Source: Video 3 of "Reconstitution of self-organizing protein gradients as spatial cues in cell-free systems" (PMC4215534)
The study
The authors put purified E. coli Min proteins into microfabricated, cell-shaped PDMS compartments lined with an E. coli lipid membrane, and test how protein patterns depend on the components and on compartment shape. There are no living cells. MinD is an ATPase that binds the membrane; MinE stimulates its ATP hydrolysis. ATP is the energy source.

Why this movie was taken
It belongs to the tests of compartment width. Wild-type MinD and MinE are present, with 10% of the MinE labelled with Atto655, so brightness (greyscale) reports MinE. Six compartments of similar length but different widths are seen together, in two columns of three, with their long axes horizontal. Individual widths are not labelled. Compartments in the width experiments had a flat bottom and are open to air at the top; the confocal focal plane was typically at the bottom, where they look smaller than at the upper rim. The movie covers 6 min in 72 frames (about 5 s apart if evenly spaced); no clock is printed. Scale bar 20 µm.

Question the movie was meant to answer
How does the MinE signal behave over time in compartments of different width?

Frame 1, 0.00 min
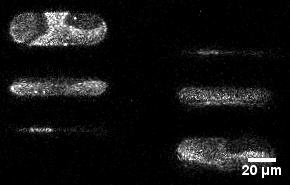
MinD and MinE, the two purified proteins here, build patterns on the bilayer lining each open compartment by cycling between membrane and buffer. MinD bound to ATP dimerises and sits on the membrane, where it recruits more MinD and also MinE. MinE triggers ATP hydrolysis, so MinD detaches and must exchange its nucleotide before it can rebind. In E. coli this cycle drives pole-to-pole oscillation that keeps the division site at midcell; on open flat membranes it gives travelling waves. The experiment asks how far a compartment's width decides between such behaviours, with labelled MinE as the readout.

The proteins are already patterned at the start. In the widest compartment MinE is concentrated in a broad, branching zone with sharp edges, flanked by two areas with much less MinE, so this membrane holds more than one domain across its width as well as along its length. MinE in the two narrowest compartments is enriched in one short stretch left of the middle, so its pattern varies essentially along the long axis only. The intermediate ones differ: one has more MinE toward both ends, another is nearly even. A single frame cannot separate travelling waves from oscillation, and the compartments are probably at different phases of their cycles.

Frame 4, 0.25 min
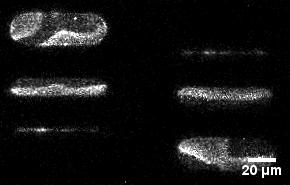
MinE is leaving the membrane along moving fronts while gathering elsewhere, so these are active cycles rather than fixed domains. In the widest compartment the branch reaching the upper wall narrows and disappears within 15 s. The remaining zone retreats along the lower wall at roughly 0.4 µm/s, and MinE accumulates at the left pole, across a depleted gap. The retreating zone has a bright rim. On flat membranes MinE peaks at a wave's trailing edge, where its density is enough to drive MinD off, and that probably explains the rim. The lower-right compartment develops a similar slanting edge near its left end.

The two intermediate compartments now polarise across their width: MinE concentrates along the lower long wall in one and clears from the lower side of the other. They are therefore still wide enough for transverse patterns. In both narrowest compartments the MinE patch shortens, and faint signal appears nearer the ends, probably as released proteins rebind there, but whether this becomes pole-to-pole oscillation is not yet shown.

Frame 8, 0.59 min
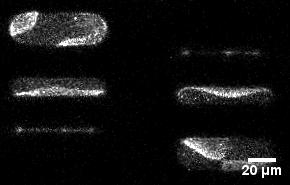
MinE keeps being cleared along sharp fronts, and the clearance is uneven. In the widest compartment the lower-wall zone retreats about 12 µm toward the right pole in 20 s, roughly 0.6 µm/s, whereas the left-pole domain shrinks only a few micrometres and its MinE becomes denser. That would fit MinE accumulating on the remaining MinD before ejecting it, though MinD is not imaged. The lower-right compartment's slanting front advances toward its upper wall, leaving depleted membrane behind.

Both intermediate compartments sharpen their transverse polarity: MinE thins to a strip along the lower wall in one and to a curved band against the upper wall in the other.

In the narrowest compartments the original MinE patches fade while others strengthen at the left end, near the middle and toward the right end. These compartments, about 60 µm long, probably exceed one pattern wavelength, favouring several maxima as in filamentous E. coli. Repeated alternation at fixed sites, which would show a standing oscillation, has not yet been seen.

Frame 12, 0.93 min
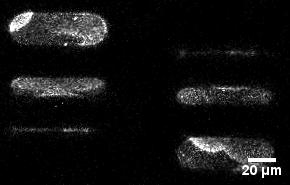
MinE is now re-forming domains on membrane that was cleared earlier, so both halves of the cycle, ejection and rebinding, are visible. In the left intermediate compartment the lower-wall strip shortens from both ends while MinE builds up along the opposite wall and at the poles. Its partner's upper-wall band shrinks toward the middle as MinE returns diffusely, mostly at the left end and less at the right. Recovery is thus not simply wall-to-wall: these widths probably permit mixed transverse and longitudinal patterns.

In the widest compartment the lower-wall zone retreats into the lower corner of the right pole while diffuse MinE spreads through the right half, probably following MinD rebinding. The left-pole domain keeps shrinking and brightening, at only about 0.2 µm/s. The lower-right compartment's front advances similarly slowly on its left, but clears faster along the lower wall.

In the narrowest compartments the opening left-of-middle domain is gone. MinE now occupies the left end, where it is fading, and a stretch right of the middle whose two dense edges close from about 19 to 15 µm apart, so they bound one shrinking domain. This is half of a lengthwise alternation, not yet a repeat.

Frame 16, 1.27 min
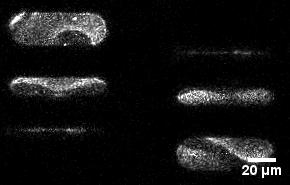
MinE in the left intermediate compartment has now switched walls. Its last lower-wall patch shrinks toward the middle and disappears, while MinE gathers in a V-shaped domain along the opposite wall, cleared beneath both poles by dense-edged fronts. This is the first wall-to-wall transfer, about half a transverse cycle, though not yet a repeat. The right intermediate compartment is at a different stage: its upper-wall MinE is gone by 1.10 min and the protein builds up at both poles, more at the left, with a depleted middle. Its left neighbour held a similar pole-rich state at 0.00 min, so the two may differ in phase rather than in mode.

The widest compartment opens a new cleared area on its lower wall. Its MinE-rich rim spreads sideways at about 0.3–0.4 µm/s, while the old left-pole domain dwindles to a sliver. In the lower-right compartment the front's upper end travels rightward at roughly 0.6 µm/s and MinE refills the membrane behind it, as in a travelling wave, probably as MinD rebinds.

In the narrowest compartments MinE still varies only lengthwise: the right-hand domain keeps closing on its centre, the left-end patch is gone, and a return to the left is not yet seen.

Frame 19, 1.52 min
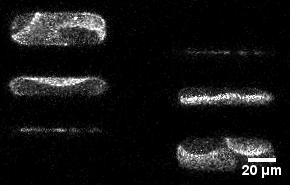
MinE in the right intermediate compartment has polarised across its width again. The protein first bridges the depleted middle between the two poles, then clears from the upper wall, leaving a dense band toward the lower side. Since its earlier band lay on the upper wall, this compartment also switches walls, passing through a pole-rich stage. In its left neighbour, MinE retracts from both poles into a lens against the upper wall while faint signal returns at the poles, mirroring the earlier lower-wall collapse.

The lower-right compartment's first front moves its upper end rightward at about 0.8 µm/s, and a second dense-edged front forms in the refilled left half, which supports successive waves. In the widest compartment, the left-pole sliver disappears and a diagonal front appears farther in within about 10 s, probably by new MinE accumulation rather than the sliver moving.

In the narrowest compartments the right-hand domain shrinks to a remnant while MinE reappears left of the middle, with dense edges about 25 µm apart, and a faint patch forms near the right end. MinE is thus returning to where it began, so lengthwise alternation is now clear.

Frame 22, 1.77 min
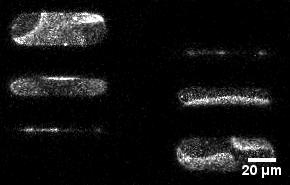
MinE in the left intermediate compartment is finishing its stay on the upper wall. The lens shrinks from about 46 to 22 µm long and thins to a dense sliver, its ends retracting at roughly 0.8 µm/s, while diffuse MinE returns from both poles. The lower-wall domain collapsed in the same way, so the ejection step repeats on the opposite wall, though return to the lower wall is not yet seen. Its right neighbour confines MinE to a thinning band along the lower wall.

In the widest compartment, MinE leaves the right pole's rim within about 5 s and condenses into a dense patch on the upper wall, while the recently cleared lower membrane refills diffusely, probably through MinD rebinding. The left front advances at about 0.35 µm/s. The lower-right compartment's leading front also slows, to about 0.3 µm/s, as its domain shrinks from below.

The narrowest compartments each hold one domain left of the middle, whose two dense edges are now only about 18–21 µm apart, and a separate patch near the right end. With MinE alternating between sites 20–25 µm apart, each compartment holds more than one wavelength and so a multi-node standing pattern.

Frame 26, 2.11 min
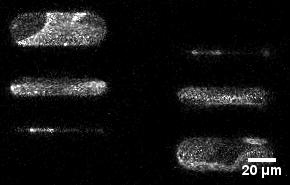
MinE in the left intermediate compartment has left the upper wall: the sliver fades within about 5 s and is gone by 1.94 min. MinE builds up at both poles, then bridges the middle more toward the lower side, probably following MinD rebinding. This repeats the pole-rich stage its right neighbour passed through earlier, so the two seem to share a cycle, out of phase. The neighbour now erodes its lower-wall band from the ends inward while MinE returns diffusely.

In the widest compartment, the right end of the upper-wall patch holds until about 1.94 min and then retracts at about 0.8 µm/s as the pole refills; the left front still creeps at about 0.2–0.3 µm/s. The lower-right compartment's leading domain shrinks as MinE refills below it, while its second front presses MinE against the lower wall.

The narrowest compartments' paired patches converge to about 13–17 µm apart with signal between them, so they are rims of one shrinking domain left of the middle. The right-end patch retreats toward its pole at the same time.

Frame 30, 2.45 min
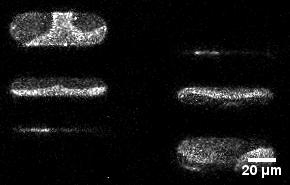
MinE in the intermediate compartments completes a full transverse cycle. In the left one it clears from the upper wall and condenses into a dense lower-wall band, the state it held near the start, so the return is now seen. Its neighbour loses the last of its lower-wall band, refills diffusely, then clears from the lower side, restoring the upper-wall band of 0.34 min. Both repeats take about 2.1 min, as expected for wall-to-wall oscillation with MinD detaching and rebinding opposite.

MinE in the widest compartment returns to a layout like the opening one: a lower-wall zone with a branch to the upper wall, between two depleted areas. The upper-wall patch retracts at about 0.5 µm/s on its right, while the left front still creeps. The lower-right compartment loses its old upper-wall domain by about 2.3 min and builds a dense one at the right pole as its lower-wall band fades to a sliver.

In the narrowest compartments the left-of-middle domain nears the end of its contraction. The lower one repeats its opening state after about 2.3 min, a complete lengthwise cycle, and the upper one is slightly behind.

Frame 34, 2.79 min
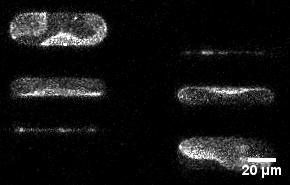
MinE repeats its opening sequence in the widest compartment. The branch to the upper wall thins and is gone by 2.70 min, and the lower-wall zone then retreats from the left at about 0.6 µm/s, as near the start. MinE refills the left pole as a distinct domain across a depleted gap, probably on rebound MinD. The cycle takes roughly 2.4 min, so its branching patterns recur.

In the lower-right compartment MinE leaves the right-pole domain within about 20 s, while a new slanting front clears the lower-left membrane. The first front there also cleared lower membrane and the second pressed MinE against the lower wall, so successive waves may alternate between walls.

Both intermediate compartments enter ejection again: their wall bands shorten or thin as faint MinE returns opposite.

In the lower-left narrow compartment the left-of-middle domain is gone and MinE appears at the left end and in two patches right of the middle, the sites that strengthened at 0.59 min. Those two are the edges of a new right-hand domain, so MinE has switched sides again in a multi-node standing oscillation. The upper compartment still holds the last of its left-of-middle domain.

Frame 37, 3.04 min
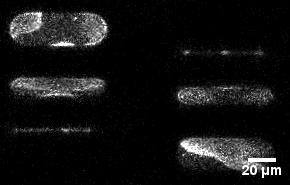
MinE repeats its cycle in every compartment, with ejection and rebinding running side by side. In the left intermediate one, the lower-wall strip collapses from about 58 to 24 µm long while MinE builds up opposite and at both poles, bounded below by a new sharp front. This second transfer to the upper wall follows the matching stage of the first by about 2.1 min. Its neighbour's upper-wall band dwindles to a faint remnant as MinE returns at both poles, repeating its pole-rich stage.

In the widest compartment, the lower-wall zone condenses and splits in two while MinE refills diffusely inside the right pole. The left-pole domain shrinks slowly again, at roughly 0.2 µm/s. The lower-right front clears more lower membrane and compresses MinE toward the upper left, as the first wave did.

The upper narrow compartment now loses its left-of-middle domain and gains three patches 25–28 µm apart: one at the left end and two that mark the edges of a new right-hand domain. In the lower one, the left-end patch fades and the right-hand edges converge, so it is ahead in the same alternation.

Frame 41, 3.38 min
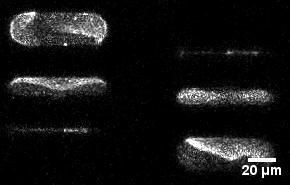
MinE repeats the 1.27 min layout in both intermediate compartments about 2.1 min later, so their cycle keeps a steady period. In the left one, the lower-wall remnant disappears and fronts clear MinE beneath both poles, leaving the same V-shaped domain on the upper wall. Its neighbour loses its upper-wall remnant within 5 s, then brightens at both poles, more at the left, and starts bridging the middle, probably as MinE joins rebinding MinD.

The two widest compartments lag: they resemble their states near 0.93 min, about 2.4 min earlier. In the widest, the lower-wall domain is ejected completely in about 10 s. A new dense-edged front then opens across the refilled right half, clearing lower membrane, while the left domain retreats at about 0.2 µm/s along the upper wall and 0.5 µm/s at mid-width, with MinE refilling beneath it. The lower-right front becomes V-shaped as clearing also begins on its right, so MinE lifts off the lower wall.

In both narrowest compartments, MinE fades at the left end and the edges of the right-hand domain draw together with signal between them, as they did about one lengthwise cycle earlier.

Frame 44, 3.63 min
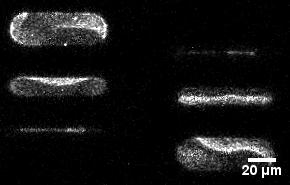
MinE in the right intermediate compartment fills the gap between its poles, then leaves the upper side within about 10 s and condenses into a dense band toward the lower side. In the left one, MinE retracts from both poles at roughly 0.6 µm/s on average into an upper-wall lens about 44 µm long, and diffuse MinE returns at the poles. Both repeat their 1.52 min states about 2.1 min later, so the neighbours keep their phase difference.

MinE in the lower-right compartment clears from below and its V flattens into a wavy, dense-edged band. The front's upper end moves right at about 0.5 µm/s while MinE refills the left half, probably on rebound MinD.

In the widest compartment, the right front swings nearly parallel to the long walls as its right side rises, and the left domain withdraws along the upper wall at about 0.35 µm/s.

In the lower narrow compartment the right-hand domain is nearly closed and diffuse MinE is returning left of the middle, the start of the next switch. The upper one is slightly behind, with its right-hand edges still about 15 µm apart.

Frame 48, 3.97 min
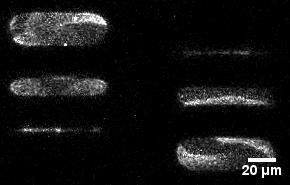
MinE in the left intermediate compartment completes another ejection from the upper wall. The lens retracts from about 44 to 20 µm, then almost vanishes within the next 5 s, while MinE builds up at both poles, probably on rebound MinD. This wall emptied the same way about 2 min earlier. Its neighbour's lower-wall band thins from its ends, keeping the offset in phase.

In the lower-right compartment, the leading front's upper end advances at about 0.7 µm/s. A new dense edge forms in the refilled left half and moves toward the lower wall, repeating the earlier second front, which strengthens the case for successive waves alternating between walls.

In the widest compartment, MinE condenses from below into a dense upper-wall patch reaching the right pole, much as at 1.77 min. The left-pole rim fades and MinE condenses at the lower left; the diagonal front of 1.52 min has not re-formed yet.

In the lower narrow compartment the right-hand domain closes and vanishes while a separate domain with dense edges about 20 µm apart condenses left of the middle and faint signal appears at the right end. At 3.80 min both domains are present side by side, so MinE switches sites rather than sliding leftward.

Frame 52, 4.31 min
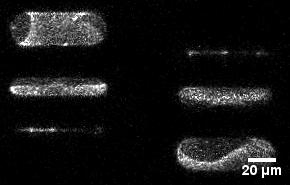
MinE in the left intermediate compartment returns to the lower wall for a second time. It bridges the gap between the poles, then clears from the upper side and condenses below, as at 2.45 min. Its neighbour erodes its lower-wall band from the ends inward, then refills almost evenly, probably on rebinding MinD.

In the lower-right compartment MinE leaves the old upper-wall domain within about 15 s, while the second front moves toward the lower wall at roughly 0.3 µm/s. Its right arm climbs to meet MinE refilling the right pole, forming one S-shaped wave.

In the widest compartment the upper-wall patch dwindles from its right end and the right pole refills. MinE at the left pole clears behind a nearly transverse front that creeps inward at only about 0.15 µm/s, so the earlier left front recurs, later in its cycle and reoriented.

In the lower narrow compartment both ends of the left-of-middle domain retract, from about 29 to 22 µm. In the upper one the right-hand domain vanishes and MinE reappears left of the middle between edges about 24 µm apart, with a patch at the right end: the same switch, about 0.4 min after its neighbour.

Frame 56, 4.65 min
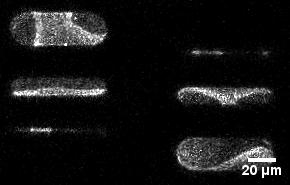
MinE repeats its cycle in every compartment, in about 2.1 min at intermediate width. In the left intermediate compartment, MinE thins to a strip along the lower wall, as at 0.59 and 2.45 min. Its neighbour's fresh, even coat clears beneath both poles, leaving MinE in a V on the upper wall. The left compartment formed that shape at 1.27 and 3.38 min, so both share one sequence, out of phase.

The widest compartment loses MinE from its upper right within about 5 s, probably as MinD detaches, and the new dense-edged front then creeps at about 0.3 µm/s. The left front straightens, its lower end catching up. MinE again spans the width between two depleted areas, about 2.2 min after the similar 2.45 min layout.

In the lower-right compartment, the lower-wall band fades to a sliver as MinE concentrates near the right pole, also as at 2.45 min.

Both narrowest compartments shorten their left-of-middle domains, whose edges are now about 10 µm apart in the lower one and 16 µm in the upper, each a single shrinking domain.

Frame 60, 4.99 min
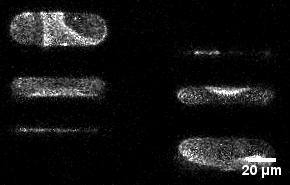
MinE is again ejected from shrinking domains while it rejoins membrane cleared earlier, probably following MinD rebinding. In the right intermediate compartment, the V retracts to an upper-wall lens about 31 µm long. Its right arm goes first, at roughly 0.7 µm/s, as diffuse MinE returns at both poles, more at the left. The left compartment made this same V-to-lens change twice, which supports one shared sequence. That neighbour's lower-wall strip now thins and shortens to about 48 µm, with faint MinE refilling opposite.

In the widest compartment, two fronts close in at about 0.3 µm/s each, narrowing the upper part of the MinE zone from about 28 to 17 µm. The left pole refills across a depleted gap, as at 2.79 min.

In the lower-right compartment, MinE shrinks toward the lower wall near the right pole, while the refilled left half starts clearing along its lower edge, probably the next wave.

The upper narrow compartment's domain contracts slightly. In the lower one the left-of-middle domain closes and MinE reappears at the left end and right of the middle, the same switch as at 2.79 min and so another half-cycle of lengthwise alternation.

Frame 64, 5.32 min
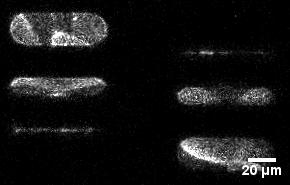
MinE starts its third transfer to the upper wall in the left intermediate compartment. The lower-wall strip collapses from about 50 to 12 µm, while MinE rebuilds opposite, densest at both poles, above fronts clearing the lower side. This V recurs at 1.27, 3.38 and now 5.32 min. Its neighbour's upper-wall lens is gone by 5.24 min, and MinE refills both poles around a depleted middle, probably on rebound MinD.

In the widest compartment, the branch thins slowly, then clears within about 5 s, leaving a dense-rimmed lower-wall dome as the left-pole domain sharpens. In the lower-right one, the right-pole remnant vanishes and a dense slanting front again clears the lower left. Both events recur about every 2.5 min, so the two widest compartments cycle more slowly than the intermediates.

The upper narrow domain halves to about 10 µm. The lower one again shows three faint patches: a left-end domain and the two edges of the right-hand domain.

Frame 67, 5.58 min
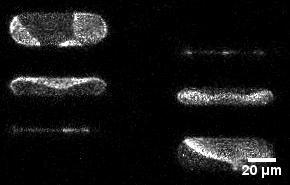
MinE reaches recurring points of its cycle at every width. In the left intermediate compartment, the lower-wall remnant vanishes by 5.49 min, leaving the upper-wall V about 2.1 min after the similar state. Its neighbour bridges its poles again and starts thinning along the upper middle, as before its earlier lower-wall bands.

In the widest compartment, MinE is ejected from the lower-wall dome, whose left edge retreats at about 0.4 µm/s. The refilled right half gains a dense transverse edge that has not yet moved, probably as MinE builds up on bound MinD. The left domain erodes mainly at its upper end. The lower-right front keeps clearing the lower left at roughly 0.3 µm/s.

The upper narrow compartment replaces its left-of-middle domain with patches at the left end and at the two edges of a right-hand domain, while the lower one loses its left-end patch and keeps an 18 µm right-hand domain. These states recur about every 2.6 min in the upper and 2.3 min in the lower compartment, so lengthwise alternation is established and is also slower than the intermediates' transverse cycle.

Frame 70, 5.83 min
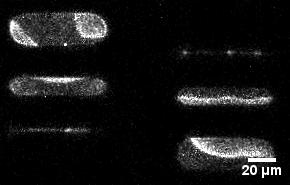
MinE runs one more round of ejection and rebinding, keeping each compartment's rhythm. In the left intermediate compartment, the V retracts from both poles into an upper-wall lens about 32 µm long as diffuse MinE returns behind it, probably on rebound MinD. Its neighbour loses MinE from the upper side and condenses it into a lower-side band. Both repeat states seen about 2.1 min earlier, still out of phase.

In the widest compartment, the lower-wall remnant is ejected completely within 10 s. The right domain lifts off the lower wall at roughly 0.3 µm/s while its upper-left corner stays put, so clearance enters from below. In the lower-right compartment, clearing spreads along the lower right and the front's upper end advances at about 0.3 µm/s.

In the upper narrow compartment the two edges of the right-hand domain draw closer, from about 26 to 19 µm apart, while the left-end domain shrinks toward its pole. The lower one's right-hand domain shrinks as faint MinE extends leftward. So far, switching between walls appears only in the wider compartments; the narrowest are too thin here to show any transverse pattern.

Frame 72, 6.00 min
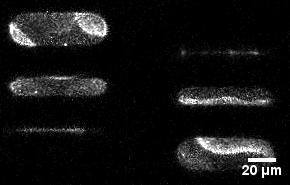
MinE is being driven off shrinking domains and returning elsewhere, so the cycle still runs as the movie ends. In the left intermediate compartment, the upper-wall lens collapses from about 32 to 16 µm, each end retracting at roughly 0.7 µm/s, while MinE rebuilds at both poles, probably on rebound MinD. Its neighbour's lower-side band thins. Both approach their 3.97 min states, about 2.1 min later and still out of phase.

In the widest compartment, clearance of the right domain is fastest at its lower-left corner, about 0.5 µm/s, turning the front diagonal as faint MinE refills the middle. The left domain shrinks more slowly, near 0.2 µm/s. The lower-right front's upper end advances at about 0.4 µm/s, with MinE returning behind it.

In the upper narrow compartment, signal fills in between the converging edges of the right-hand domain as the left-end patch fades, as at 3.38 min. The lower one's right-hand domain closes to a single patch while MinE returns diffusely to its left, as at 3.63 min, so the lengthwise alternation also continues.

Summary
MinE and MinD cycle between membrane and buffer: ATP-bound MinD binds the bilayer and recruits MinE, which triggers hydrolysis and ejects MinD. MinE shows both halves of this cycle throughout, leaving along sharp, often dense-edged fronts and returning diffusely to cleared membrane, probably on rebound MinD, which is not imaged.

The two intermediate compartments switch MinE between their long walls. The left one concentrates it in a V on the upper wall at 1.27, 3.38 and 5.32 min and in a lower-wall band at 2.45 and 4.65 min, a period of about 2.1 min. Its neighbour runs the same sequence out of phase.

The two widest carry slanting or transverse fronts, mostly at 0.2–0.8 µm/s, and repeat their layouts inexactly about every 2.2–2.5 min. Flat-membrane waves in other work run at 0.1–0.6 µm/s (PMC6803595); the highest values here follow a slanting front's end along a wall, which outruns the front itself.

The two narrowest alternate MinE lengthwise in a multi-node standing pattern. A domain left of the middle, accompanied by the right end, shrinks between two dense rims and vanishes; MinE then fills the left end and a domain right of the middle. The left-hand domain recurs at 0.00, 2.45 and 4.65 min, with periods of about 2.3 min (lower left) and 2.6 min (upper right). The cycle is still running at 6 min.

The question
MinE stays dynamic at every width, but wider compartments allow more complex patterns. In the narrowest it alternates lengthwise (0.00, 3.04, 4.65 min) between sites 20–25 µm apart. Other work finds single pole-to-pole oscillation mainly at lengths of 15–35 µm and multi-node standing waves in longer compartments (PMC6803595), which fits these 60–70 µm ones. At intermediate width MinE oscillates from wall to wall (left compartment, 1.52 and 4.65 min; right compartment, 1.52, 4.65 and 6.00 min). In the widest, domains and fronts vary along both axes (0.00, 1.52, 6.00 min).

The movie answers partly. In the focal plane the three classes measure roughly 2–3, 11–13 and 21–24 µm, so wall-to-wall switching appears somewhere between the first two. No threshold can be given: true widths are unlabelled, each class has only two compartments, fewer than three cycles are seen, and any transverse pattern in the narrowest would be too small to resolve.

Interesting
1. The intermediate compartments cycle in about 2.1 min, the widest in 2.4–2.5 and the narrowest in 2.3 and 2.6, so the period does not simply follow width. It may depend on the oscillation mode, transport distance or membrane-to-volume ratio. Confidence is moderate for the difference and low for the cause. Kymographs from many compartments of measured width and buffer depth would test it.

2. MinE is densest at domain edges and in the last remnants before collapse (3.04 min). In the narrowest compartments each pair of bright patches converges and merges, so they are rims of one domain. In other work MinE accumulates at the rear of the Min wave (PMC6803595); here it probably builds up as MinD is lost, raising the MinE:MinD ratio until ejection. The pattern is clear, the mechanism inferred. Two-colour imaging of MinD and MinE would test it.

3. In intermediate compartments MinE returns strongly at the poles before the middle (left, 3.97 and 6.00 min; right, 3.04 min). On the upper side of the left compartment the poles also clear about 0.3 min before the middle and refill about 0.35 min before it, so the early return may simply follow early clearing. Why the poles lead is unknown; curvature or end geometry could contribute. Compartments with square or tapered ends would separate these.

